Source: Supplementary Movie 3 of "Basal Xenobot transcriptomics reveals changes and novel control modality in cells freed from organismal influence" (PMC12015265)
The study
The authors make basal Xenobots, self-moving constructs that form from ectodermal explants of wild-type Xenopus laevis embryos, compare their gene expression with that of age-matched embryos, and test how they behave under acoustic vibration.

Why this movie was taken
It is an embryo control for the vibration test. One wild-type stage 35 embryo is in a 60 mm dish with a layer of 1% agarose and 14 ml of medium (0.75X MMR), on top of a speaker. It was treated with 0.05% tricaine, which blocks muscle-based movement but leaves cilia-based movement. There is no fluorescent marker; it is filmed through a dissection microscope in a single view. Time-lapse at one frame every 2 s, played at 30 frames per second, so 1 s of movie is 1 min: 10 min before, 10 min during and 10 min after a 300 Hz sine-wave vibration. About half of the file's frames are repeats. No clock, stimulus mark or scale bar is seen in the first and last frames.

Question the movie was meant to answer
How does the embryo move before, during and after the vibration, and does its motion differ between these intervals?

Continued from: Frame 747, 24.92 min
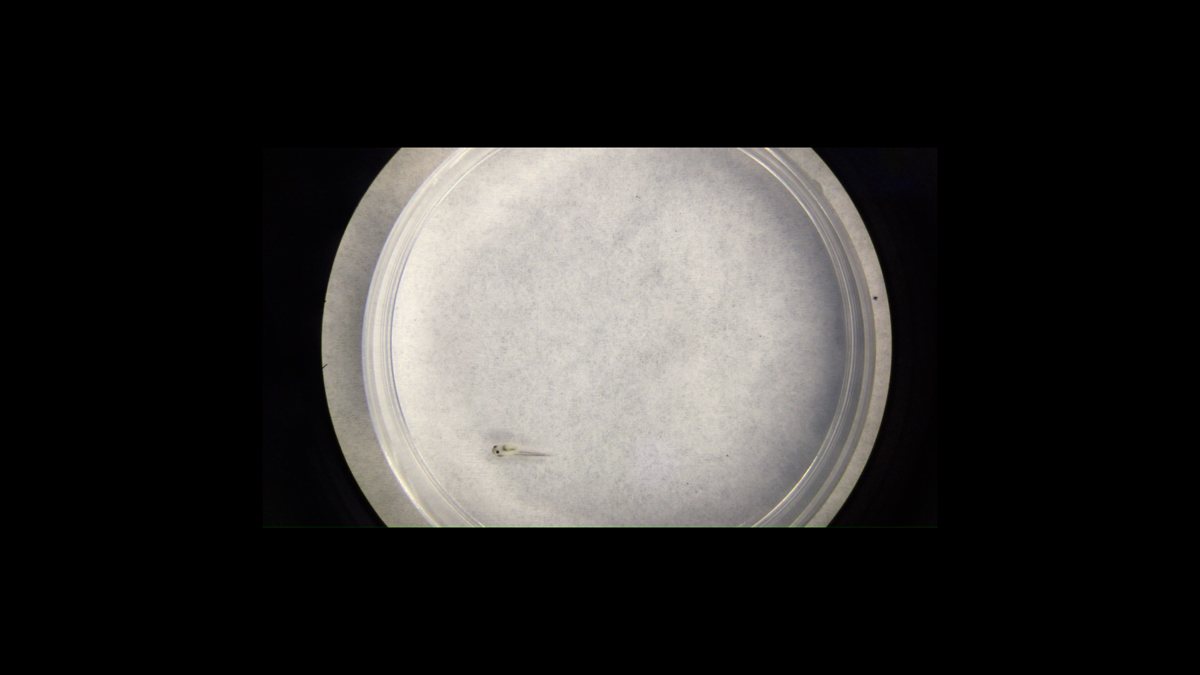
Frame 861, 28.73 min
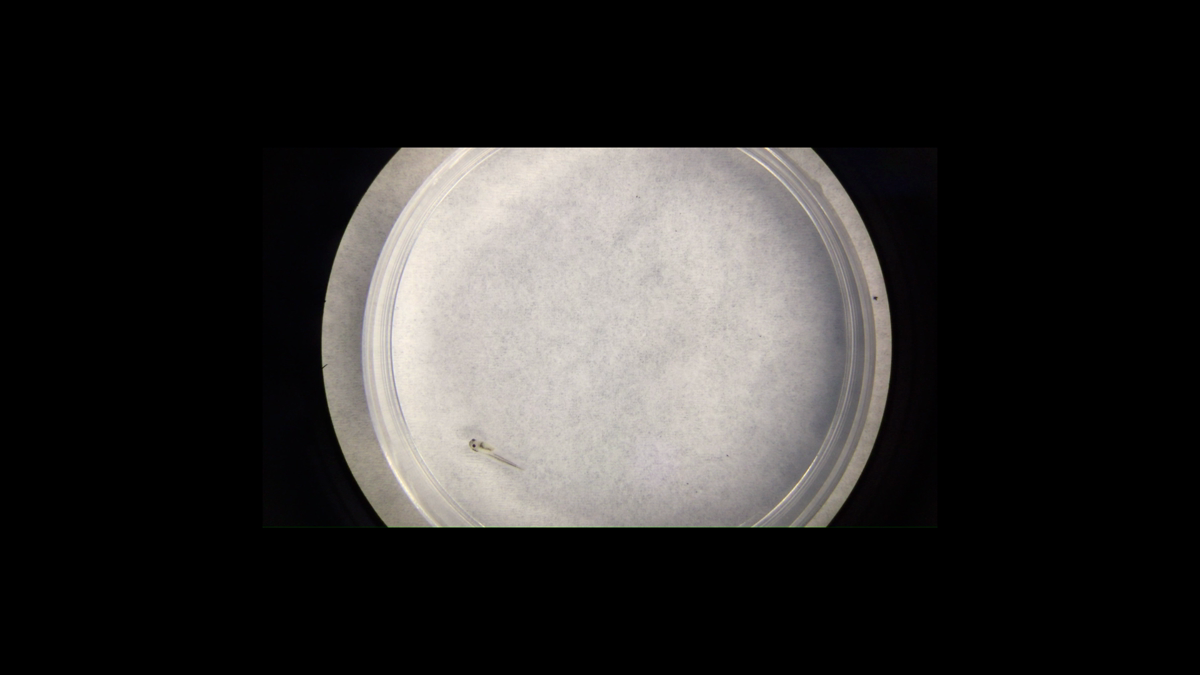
The embryo goes on slowing well after the vibration, though the cilia presumed to drive it clearly still work. Its head advances about 2.7 mm in 3.8 minutes, near 12 µm/s and almost even, against 16 in the previous stretch. The heading turns about 22° toward the belly, close to 6° per minute. The tail stays straight and slips dorsally, with no twitch or burst, so muscle is probably still blocked.

My last note suggested the drive had settled near its pre-vibration output. Speed has instead dropped below the late baseline of 16, to about that of the first minutes. This gentle fall, about 1 µm/s per minute or less, is much shallower than the changes during the vibration, so it looks like slow drift in ciliary beat, drag or local flow, or a fading after-effect. The turn, by contrast, barely changes, so it is not simply following speed down. The nearest wall, now less than a body length away, might add slight drag; the shadow gives no reliable measure of ride height.

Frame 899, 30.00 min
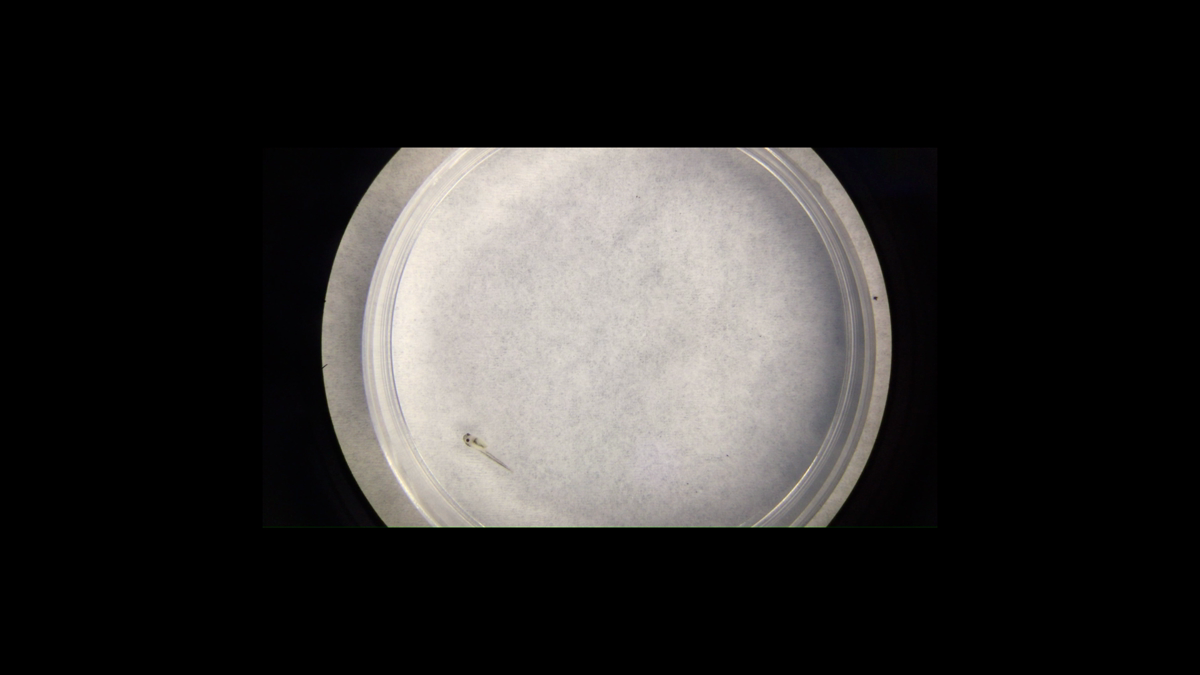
The embryo ends the recording still gliding, so its skin cilia have probably kept beating for the full half hour with the muscles quiet. Its head advances about 0.9 mm in 76 seconds, near 12 µm/s, and its heading turns about 8° toward the belly (6–7° per minute). Both match the previous stretch within error, so the decline has levelled off near the speed of the first minutes. The straight tail slips dorsally without a twitch. The wall I suggested might add drag is nearer but causes no clear further slowing.

The same curved glide persisted throughout: about 8–16 µm/s before vibration, 18–33 during it, and 18 falling to 12 afterward. Speed began to climb about four times more steeply at onset, peaked midway and fell before offset. The turn rose from 9–10 to about 13° per minute at onset and halved, to about 5, at offset. Changes at both switches favour an effect of the vibration over drift alone. They do not show whether cilia changed their beat or the shaken medium or agarose contact changed the forces on the body, and one embryo cannot exclude coincidence.

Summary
The embryo travels with its neuromuscular swimming silenced. Tricaine blocks the sodium channels that nerve and muscle need, whereas the dynein-driven skin cilia need no action potentials. In other work, tricaine-treated *Xenopus tropicalis* embryos glide forward on agarose by their cilia (PMC9988884). Cilia are too small to see here, so their role is inferred: the embryo glides head-first and smoothly, with a straight tail and no visible twitch, for 30 minutes.

Before vibration it speeds up slowly, from about 8 to 16 µm/s, while turning toward its belly. The onset at about 10 minutes brings no startle, but the glide then gains speed about four times more steeply and the turn rises from 9–10 to about 13° per minute. Speed peaks near 33 µm/s between 15 and 16 minutes, then falls to about 21 by 20 minutes. At switch-off the turn halves, to about 5° per minute, within about half a minute. The glide continues near 18 µm/s and eases to about 12 by 30 minutes. Overall the heading rotates about 235°, always ventrally. The probable mechanism is unbalanced ciliary thrust against fluid drag; medium flow is not excluded.

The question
The embryo uses the same mode of motion in all three intervals: a slow, ventrally curving, tail-straight glide. Its speed and turn do differ, averaging about 12 µm/s before, 27 during and 14 after, and about 7, 11 and 5–6° per minute. Compare its positions at 0.00, 9.49, 14.90, 20.24 and 30.00 minutes.

The movie answers the descriptive question clearly. The changes at both switches tie the difference to the vibration better than spontaneous drift does, and the dish rim stays blurred for exactly those ten minutes, confirming the stimulus. Speed, however, was already rising before onset and falling before offset. Whether cilia beat differently or the shaken medium or substrate changed the forces is not shown. In the companion movies a day 7 Xenobot, which has no muscle-based swimming, also speeds up only during vibration, while a day 1 Xenobot lies still throughout, so any streaming did not visibly move that body. One embryo without a sham run cannot decide.

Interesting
1. The embryo always turns ventrally, its tail slipping dorsally. Ventrally directed ciliary flow, stronger or less resisted over the tail, could cause this. The turn is certain; the cause is a moderate guess. Bead tracking, embryos lying on the other flank, and loss of cilia (*foxj1* or dynein knockdown) would test it.

2. Turning and speed come apart. Turning rises at onset, holds near 10° per minute while speed rises and falls, then halves at offset while speed barely drops. Total thrust and its asymmetry may respond separately, or a rotating current may have added to the turn. Confidence is high for the offset drop, moderate for the onset rise and low for the cause. Flow mapping with passive floats would help.

3. Speed rose and fell over minutes within the vibration. In other work, serotonin from skin secretory cells regulates ciliary beat in *Xenopus* embryos (PMC5483018), and mechanical stimulation of airway epithelium raises beat through ATP release (PMC5532211), so a stimulus that fades as cells adapt is plausible; flow or temperature could also do it. Confidence in the rise and fall is high, in either signal low. Sham and shifted-onset trials, high-speed beat recording and receptor blockers would separate these.

